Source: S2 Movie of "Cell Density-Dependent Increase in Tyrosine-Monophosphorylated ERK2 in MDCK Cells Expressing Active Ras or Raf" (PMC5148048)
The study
The authors made MDCK (dog kidney epithelial) cells carrying an ERK activity biosensor and a 4OHT-inducible active Ras or BRaf gene, and measure ERK activity in cells plated at different densities.

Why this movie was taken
It shows cells after 4OHT induction of KRasG12V; S1 Movie shows the line before induction. The biosensor, EKAREV-NLS, is a FRET probe located in the nucleus. Right panels: FRET/CFP ratio, coloured from red to blue, with brightness giving the mean FRET and CFP signal; a higher ratio means more ERK activity (red is taken as high, the usual convention). Left panels: transmitted light. Top row appears to be low density and bottom row high density (the matching figure used 0.5 and 4 × 10^4 cells/cm2); rows are unlabelled. The clock runs 0 to 450 min over 46 frames, about 10 min apart. The length of the scale bar is not stated for the movie.

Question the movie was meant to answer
In cells expressing KRasG12V, what is the level of ERK activity in single cells at each plating density, and does it vary over time?

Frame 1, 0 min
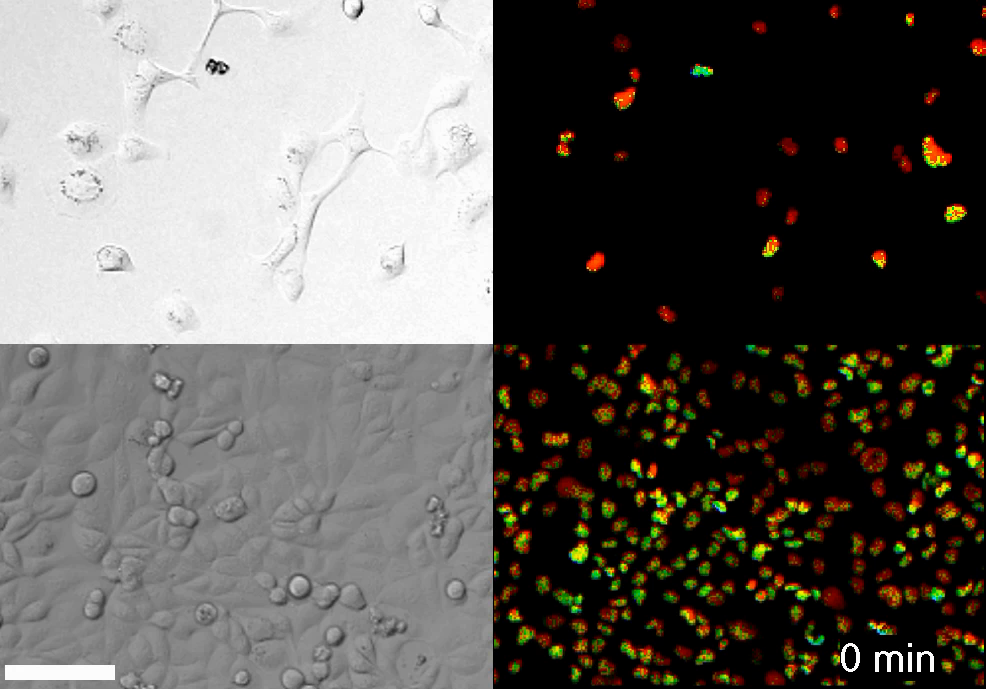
These are MDCK kidney epithelial cells that have been induced to make KRasG12V, a Ras locked mostly in its GTP-bound form, which drives Raf, then MEK, then ERK. Active ERK phosphorylates EKAREV-NLS in the nucleus; the sensor folds and FRET rises, while phosphatases reverse it, so each nucleus reports its cell's current balance of kinase and phosphatase activity. Normally, growth factors set Ras activity and feedback limits the output. The experiment asks whether crowding still shapes ERK activity when Ras is constantly on, and whether that activity is steady or fluctuates in single cells.

At the start, the sparse cells sit mostly apart, some well spread, others stretched into long, thin processes, and nearly all their nuclei read high ERK activity. The one clearly low-ratio object matches a shrunken, dark body, probably a dead cell, so its ratio should not be read as signalling. The crowded cells form a near-continuous sheet with rounded cells on top. Their nuclei range from high to intermediate, and neighbours often differ. A few large, dim, uniform high-ratio disks lie under rounded cells, so these are probably mitotic cells whose probe has left the nucleus, not big nuclei with strong ERK activity. Density therefore already appears to lower and diversify ERK output. Speckle within dim nuclei is probably pixel noise, and one frame cannot reveal pulses.

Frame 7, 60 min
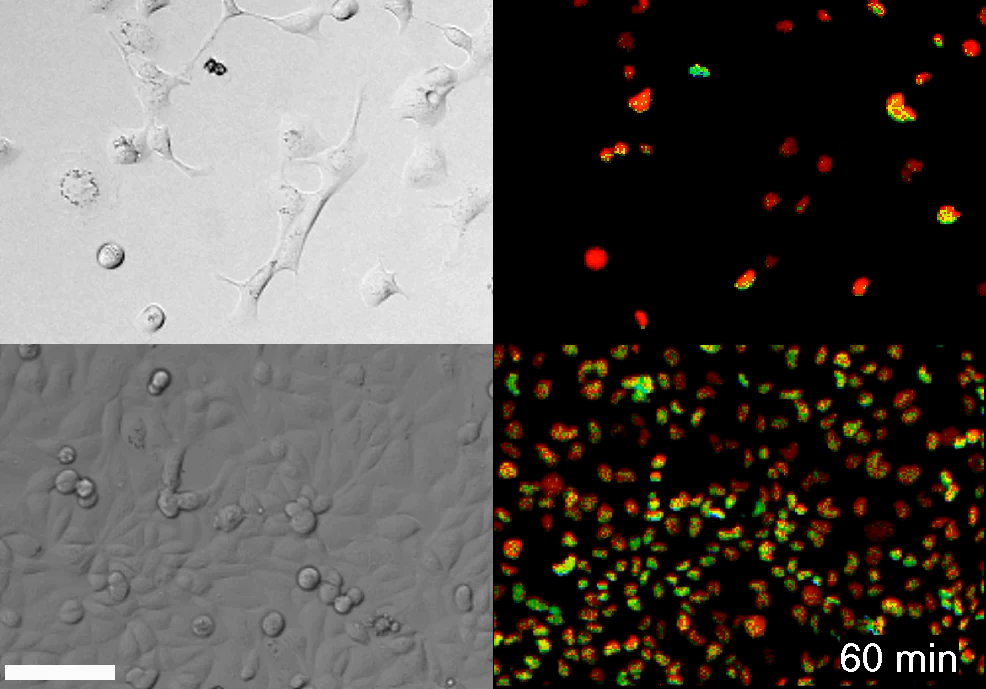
Constitutive Ras keeps ERK activity sustained in the sparse cells: interphase nuclei stay in the high range through the hour, with no off-and-on pulse, even as cells stretch, fork and shift position. ERK can promote such motility, but this interval does not test cause.

One large sparse cell builds a vacuole: a cluster of small vesicles lies beside its nucleus from the start to about 40 min, and by 60 min one large, clear vacuole sits there and dents the nucleus. This looks like vesicle fusion. In glioblastoma cells, H-Ras(G12V) produces large vacuoles derived from macropinosomes (PMC4329815), so Ras-driven macropinocytosis is a likely source here.

Another sparse cell rounds within 10 min and its reporter spreads into a smooth, uniformly high-ratio disk, probably because the nuclear envelope broke down in mitosis and released the NLS probe. It has not divided by 60 min. A further cell has just rounded. In MDCK cells, EKAREV also responds to mitotic Cdk1, even with MEK inhibited (PMC8548211), so ratios in and just before mitosis are not clean ERK readings.

In the crowded sheet, one mitotic cell blebs at 30 min and is a rounded pair by 40 min, so it probably divided. Interphase nuclei stay mixed; a slight common drift toward higher ratio is small beside the differences between cells. The ratio falls in one bright cluster under a cell that blebs at 0–10 min and then forms a rounded pair, but overlapping nuclei make that fall hard to read.

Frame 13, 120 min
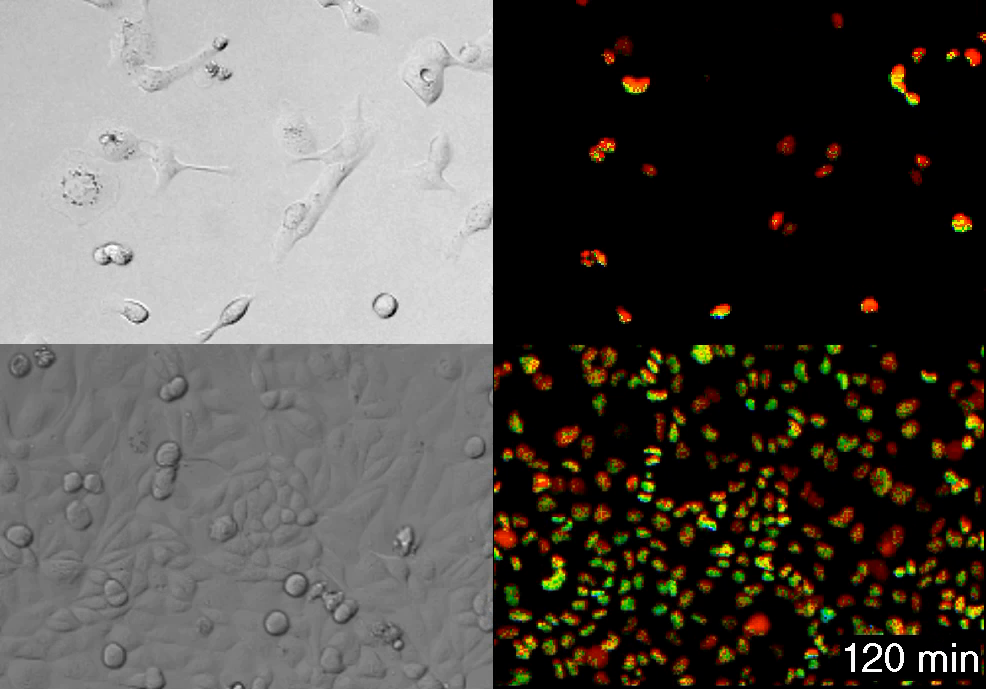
Sustained Ras signalling keeps ERK activity high in sparse interphase nuclei, with no pulse, while their cells retract, separate and respread. The large vacuole beside one big nucleus persists, and the nucleus bends round it into a crescent that is pinched almost into two lobes by 120 min, so the vacuole is deforming the nucleus while the cell goes on crawling.

The mitotic sparse cell leaves its uniform-disk stage after about 50 min: it blebs violently at 70–80 min as its reporter spreads irregularly and dims. By 90 min it is a two-lobed pair with the probe again concentrated in compact bodies, consistent with division and nuclear re-import. Several small bodies at 120 min raise the possibility of abnormal segregation or apoptosis. The other rounded cell respread without dividing, so rounding alone does not mark mitosis; a third rounds by 120 min with its reporter still compact.

The shrunken body loses its low-ratio signal between 80 and 90 min, supporting death, probably with membrane rupture and probe leakage.

Crowded nuclei remain mixed, without synchronous change. Opposed high and low edges within nuclei probably reflect channel misalignment, not local ERK differences. The bright cluster under the rounded pair resolves into a row of narrow nuclei, so overlapping, tightly packed cells contributed to its signal. One rounded crowded cell fills with a uniform high-ratio disk by about 90 min, probably entering mitosis.

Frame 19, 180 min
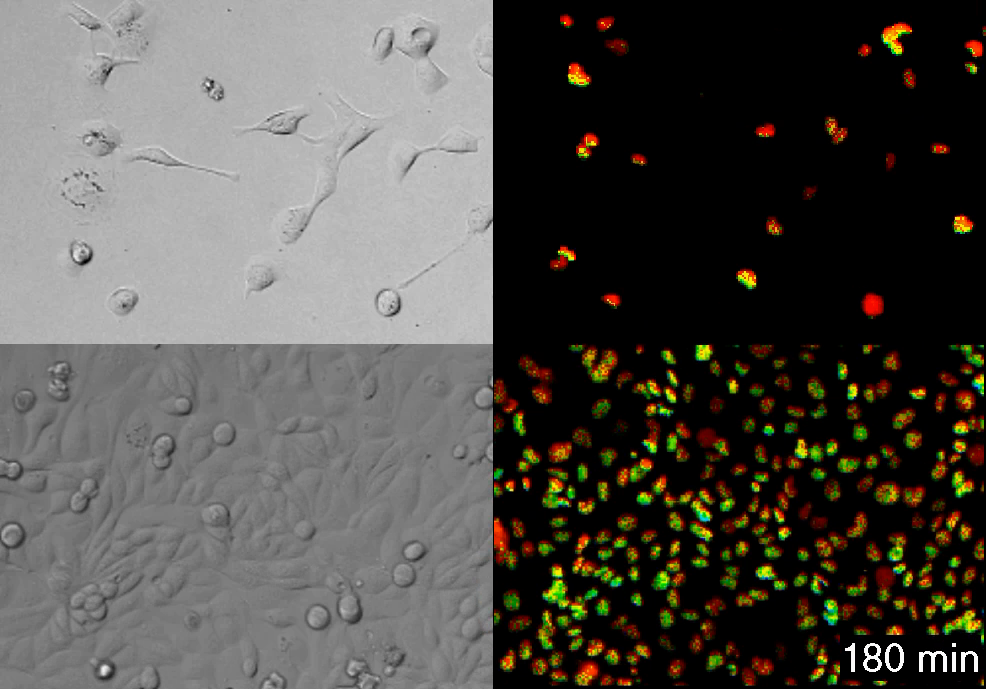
Sparse cells still hold ERK activity high. Their interphase nuclei show no off-and-on pulse, even while others pull out long processes, so shape change is not tied to an obvious switch in ERK output. The vacuolated cell rounds up sharply at 140 min, its vacuole standing out as an inner ring, and respreads by 180 min; its reporter stays in compact, high-ratio lobes throughout, so this was rounding without mitosis.

The third rounded cell has entered mitosis: by 130 min its reporter fills a uniform high-ratio disk, which persists undivided at 180 min. That is about as long as the first mitotic sparse cell spent in this state, so it gives no sign of a checkpoint delay. The earlier two-lobed pair draws into one compact, rounded body by about 150 min, still with two reporter bodies; failed cytokinesis, stacked daughters or death all fit.

Crowded nuclei remain mixed, with no synchronous pulse. Two new dim high-ratio disks match rounded cells there, probably mitotic, and a third rounded cell with a bright disk has stayed round since about 120–130 min. Another rounded cell becomes irregular and lobed by 140–150 min and loses its bright disk, suggesting violent blebbing at mitotic exit or death.

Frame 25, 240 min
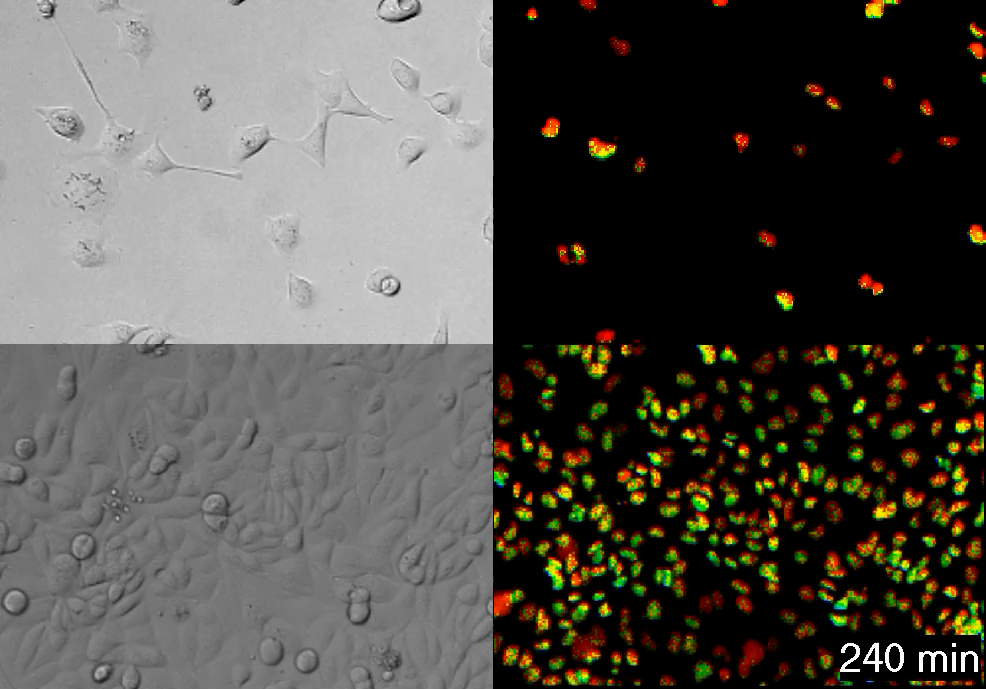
Sustained Ras still lets cells enter and leave mitosis, but division looks abnormal in at least one sparse cell. The third mitotic sparse cell exits after about an hour: it blebs violently at 190 min as its reporter becomes irregular, contracts by 200 min, and contains two compact reporter bodies from about 210 min, consistent with chromosome separation and nuclear re-import. Whether cytokinesis finishes is not yet clear. The earlier compact two-lobed body respreads by 210 min as apparently one flat cell with two lobed reporter bodies, briefly joined in a U, which weakens death and favours failed cytokinesis.

In the crowded sheet, one uniform high-ratio disk lasts through 190 min, its cell blebs at 200 min and then becomes a rounded pair, so blebbing there accompanied mitotic exit rather than death. By contrast, the cell with the bright disk that rounded near 120–130 min is still round and undivided at 240 min, roughly twice as long as the sparse mitoses, which suggests a mitotic delay. Two more cells round at 220–230 min with dim disks.

Sparse interphase nuclei keep ERK output high without a pulse, even in a cell that migrates away trailing a long process. Crowded nuclei stay mixed and unsynchronised; individual nuclei mostly keep their own level, high or intermediate, from hour to hour. Both fields drift slightly toward lower ratios, too gradually for a pulse and possibly through bleaching or growing channel misalignment.

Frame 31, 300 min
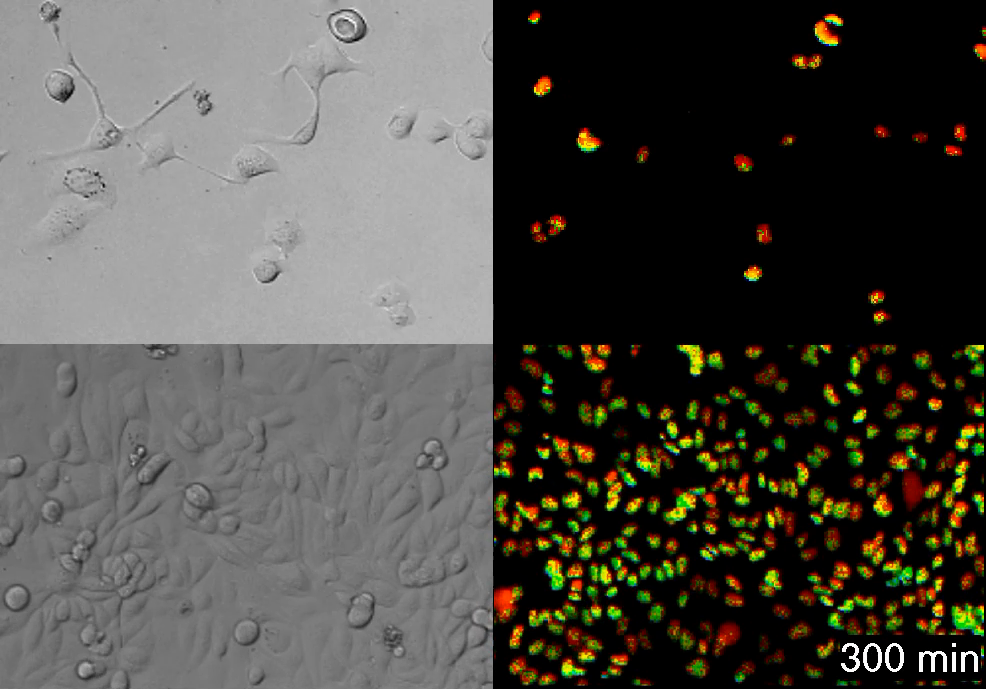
KRasG12V keeps ERK output high in sparse interphase nuclei, still with no pulse, while their cells crawl, trail long processes and regain contact. The vacuolated cell rounds again by 290 min, and its crescent nucleus wraps the large vacuole it has carried since the first hour. A vacuole that grew from small vesicles fits Ras-driven macropinocytosis better than an engulfed cell.

The cell that left mitosis near 190 min flattens, and its two nuclei move apart beneath what looks like two adjoining daughters, so its cytokinesis probably succeeded. The earlier respread cell elongates with separate reporter bodies still inside one outline, one of them apparently fragmented, which further supports failed cytokinesis.

In the crowded sheet, one cell completes a recognisable mitosis: it rounds by 230 min, shows a metaphase-like band by 250 min, two separated bands by 260 min, and is two rounded daughters by 270 min. Another nucleus, compact at 290 min, gives way at 300 min to a broad, dim, high-ratio patch under a cell starting to round, probably nuclear envelope breakdown. Two other rounded cells remain undivided with persistent disks, one of them since about 120–130 min, so mitotic duration varies widely in the sheet. Interphase nuclei there stay mixed and unsynchronised.

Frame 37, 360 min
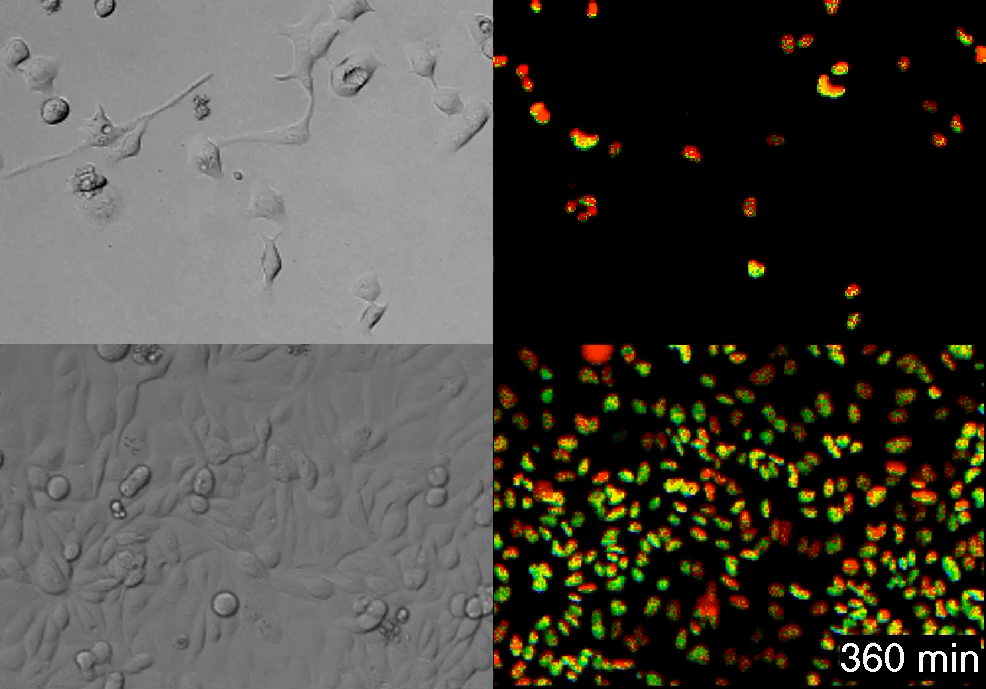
KRasG12V cells keep ERK output high in most sparse nuclei, with no pulse as they migrate or respread. The vacuolated cell flattens and crawls, and its single large vacuole is squeezed into a slit at 340–350 min while the nucleus stays bent round it.

The cell that probably failed cytokinesis crawls into contact with a flat, granular neighbour that has carried no visible reporter since the start. Its own reporter forms a ring of several small, high-ratio bodies, suggesting a fragmented or multilobed nucleus. The reporter-free neighbour collapses between 350 and 360 min into a small, lumpy body, probably the start of death; lacking reporter, its ERK activity is unknown.

In the crowded sheet, the patch seen at 300 min becomes a round disk by 310–320 min, its cell blebs at 340 min and is a rounded pair by 350 min, so mitosis took about 40 min. Another disk appears by 330 min, probably another mitosis. The long-rounded cell is still undivided at 340 min, over three and a half hours after the earliest frame in which it was round, and is then lost from view at the field edge; a second has stayed round since about 230 min. Interphase nuclei there remain mixed, without synchronous change.

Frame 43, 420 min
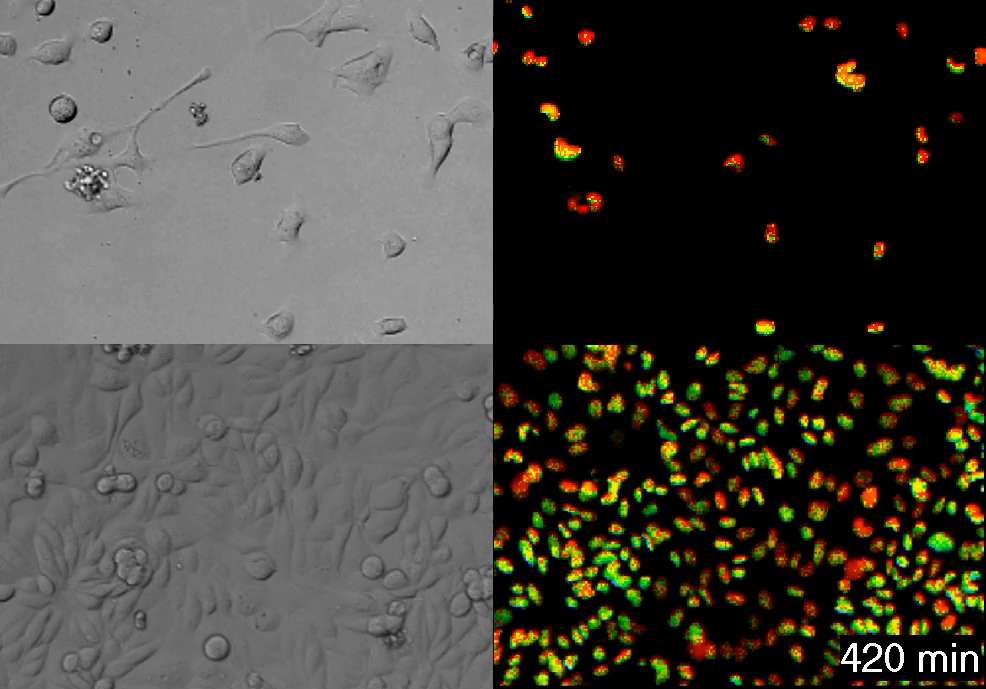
Strong Ras signalling still keeps ERK output high in sparse interphase nuclei, without a pulse, while contacts break and cells respread. In the vacuolated cell, several separate round vacuoles replace the one large vacuole by 370 min; the cell rounds up at 380–400 min with these sharp-edged inclusions inside and flattens again by 410 min. Its reporter stays in a compact crescent and a neighbouring lobe throughout, so the nuclear envelope stayed intact and this was not mitosis. Fission or fresh vesicle formation could explain the change, and both fit vacuoles rather than one engulfed cell. Another sparse cell carries a smaller vacuole against a half-moon nucleus, so this is not unique to one cell.

Beside the cell with the fragmented nucleus, the collapsed reporter-free neighbour breaks into bright, refractile blebs, probably apoptotic. The reporter ring persists, opening into an arc by 420 min, and the flat cell that owns it remains beneath.

In the crowded sheet, one mitotic disk lasts to 390 min and then breaks up, consistent with exit or death. The large cell that rounded near 230 min stays undivided with its disk for a fourth hour, strongly suggesting mitotic delay, and another cell rounds with a high-ratio disk near 390–400 min. Interphase nuclei remain mixed and unsynchronised.

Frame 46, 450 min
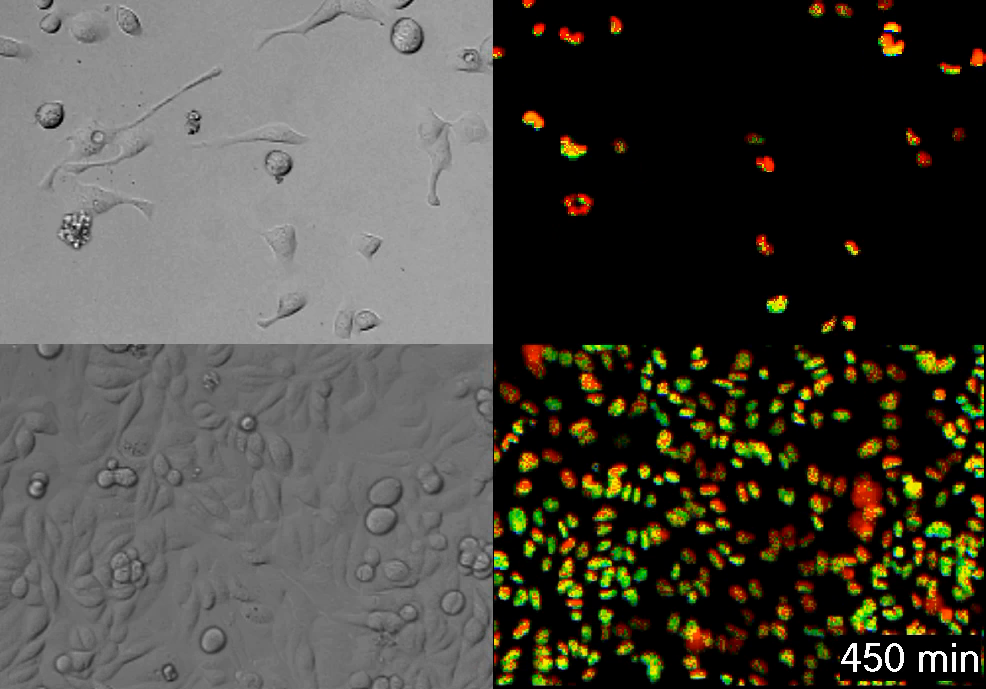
Sustained Ras signalling keeps ERK output high in most sparse interphase nuclei to the end, with no pulse. The vacuolated cell contracts and rounds once more between 430 and 440 min, but its reporter stays compact and lobed, so it is not in open mitosis. The apoptotic neighbour detaches from the cell with the ring-shaped nucleus, which keeps its high-ratio reporter and spreads.

In the crowded sheet, two adjacent high-ratio nuclei give way to one broad patch at 430 min, then two dim disks as the two cells round side by side with a clear boundary between them. These neighbours, perhaps sisters cycling in step, probably entered mitosis together. The cell that rounded near 400 min blebs at 430 min, as at other mitotic exits. The large rounded cell remains undivided about 220 min after rounding, strengthening the case for mitotic delay.

Interphase nuclei there remain mixed, without synchronous change, and most followed nuclei have kept their own level for hours rather than switching: crowding apparently still limits ERK output downstream of, or despite, active Ras, and sets a steady level rather than pulses. Both fields read slightly lower than in the first hour, a gradual drift that bleaching or channel misalignment could produce. Sampling every 10 min could miss brief pulses.

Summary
KRasG12V drives Raf, MEK and then ERK, while phosphatases and feedback oppose them; nuclear EKAREV-NLS reports the balance. Sparse cells keep interphase ERK activity high from 0 to 450 min as they stretch, crawl, make and break contacts, round and respread. In the crowded sheet, nuclei stay mixed between high and intermediate ratios, and most followed nuclei keep their own level for hours, so crowding apparently still limits ERK output despite active Ras. Both fields drift slightly toward lower ratios after about 100 min, which bleaching or channel misalignment could cause.

Cells enter mitosis at both densities, and the released probe then fills a broad, high-ratio disk; EKAREV also responds to Cdk1 in MDCK cells (PMC8548211), so these ratios are excluded. Two sparse cells each spend about 50 min in this state; one probably divides, while the other later appears as one flat cell with separate, then ring-like reporter bodies, suggesting failed cytokinesis. A reporter-free neighbour of that cell collapses at 350–360 min, blebs apart, probably apoptotic, and detaches by 450 min. Another sparse cell carries large vacuoles from the first hour.

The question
The movie answers this largely. Most sparse interphase nuclei have high, sustained ERK activity; crowded nuclei have lower and more varied activity, with neighbours often differing (0, 120, 240, 360 and 450 min). Neither field pulses at 10-min sampling: the fluctuation within a followed nucleus is only about a quarter of the spread between nuclei, at both densities. In the S1 movie, before induction, it is about one and a half times the spread in crowded cells and two-thirds in sparse cells, and crowded nuclei there plainly switch on and off. KRasG12V therefore appears to replace pulsing with a steady, cell-specific level, even in crowded cells. The density difference is already present at 0 min, so its onset is not shown. Brief pulses could be missed, the high readings sit near the top of the display scale, there is no numerical ratio scale, the rows are unlabelled, and S1 shows different fields, possibly on another scale.

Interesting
1. Uneven mitosis: in the crowded sheet some cells round and divide in about 40 min, one with a visible metaphase-like band at 250 min, but two others stay round with the probe released for 200 min or more (about 130 to 340 min, and 230 to 450 min), and one sparse cell probably fails cytokinesis. Active Ras might disturb division, but without matched mitoses in uninduced cells I am only moderately sure. Test with histone and tubulin markers, with and without 4OHT or a MEK inhibitor.

2. Vacuoles beside crescent nuclei: small vesicles at 0–40 min give way to one large vacuole by 60 min that bends the nucleus, persists to about 350 min and is replaced by several by 370 min. At least one other sparse cell has a vacuole too, and none so large is evident in the sparse cells of S1. In glioblastoma cells, H-Ras(G12V) makes such vacuoles from macropinosomes (PMC4329815). Confidence is fairly high for a vacuole, moderate for macropinocytosis. Test with fluorescent dextran uptake, a membrane marker and macropinocytosis inhibitors.

3. Patchiness within the sheet: crowded nuclei with more close neighbours read slightly lower (rank correlation 0.2–0.4 in five frames). Nuclear size shows no clear relation, but brighter nuclei also read lower, and allowing for brightness leaves only a weak density effect. Local crowding might tune ERK output, but probe level or background could explain much of it. Confidence is low. Test by tracking ratio against local cell area, with background correction, a non-phosphorylatable sensor and phospho-ERK staining.

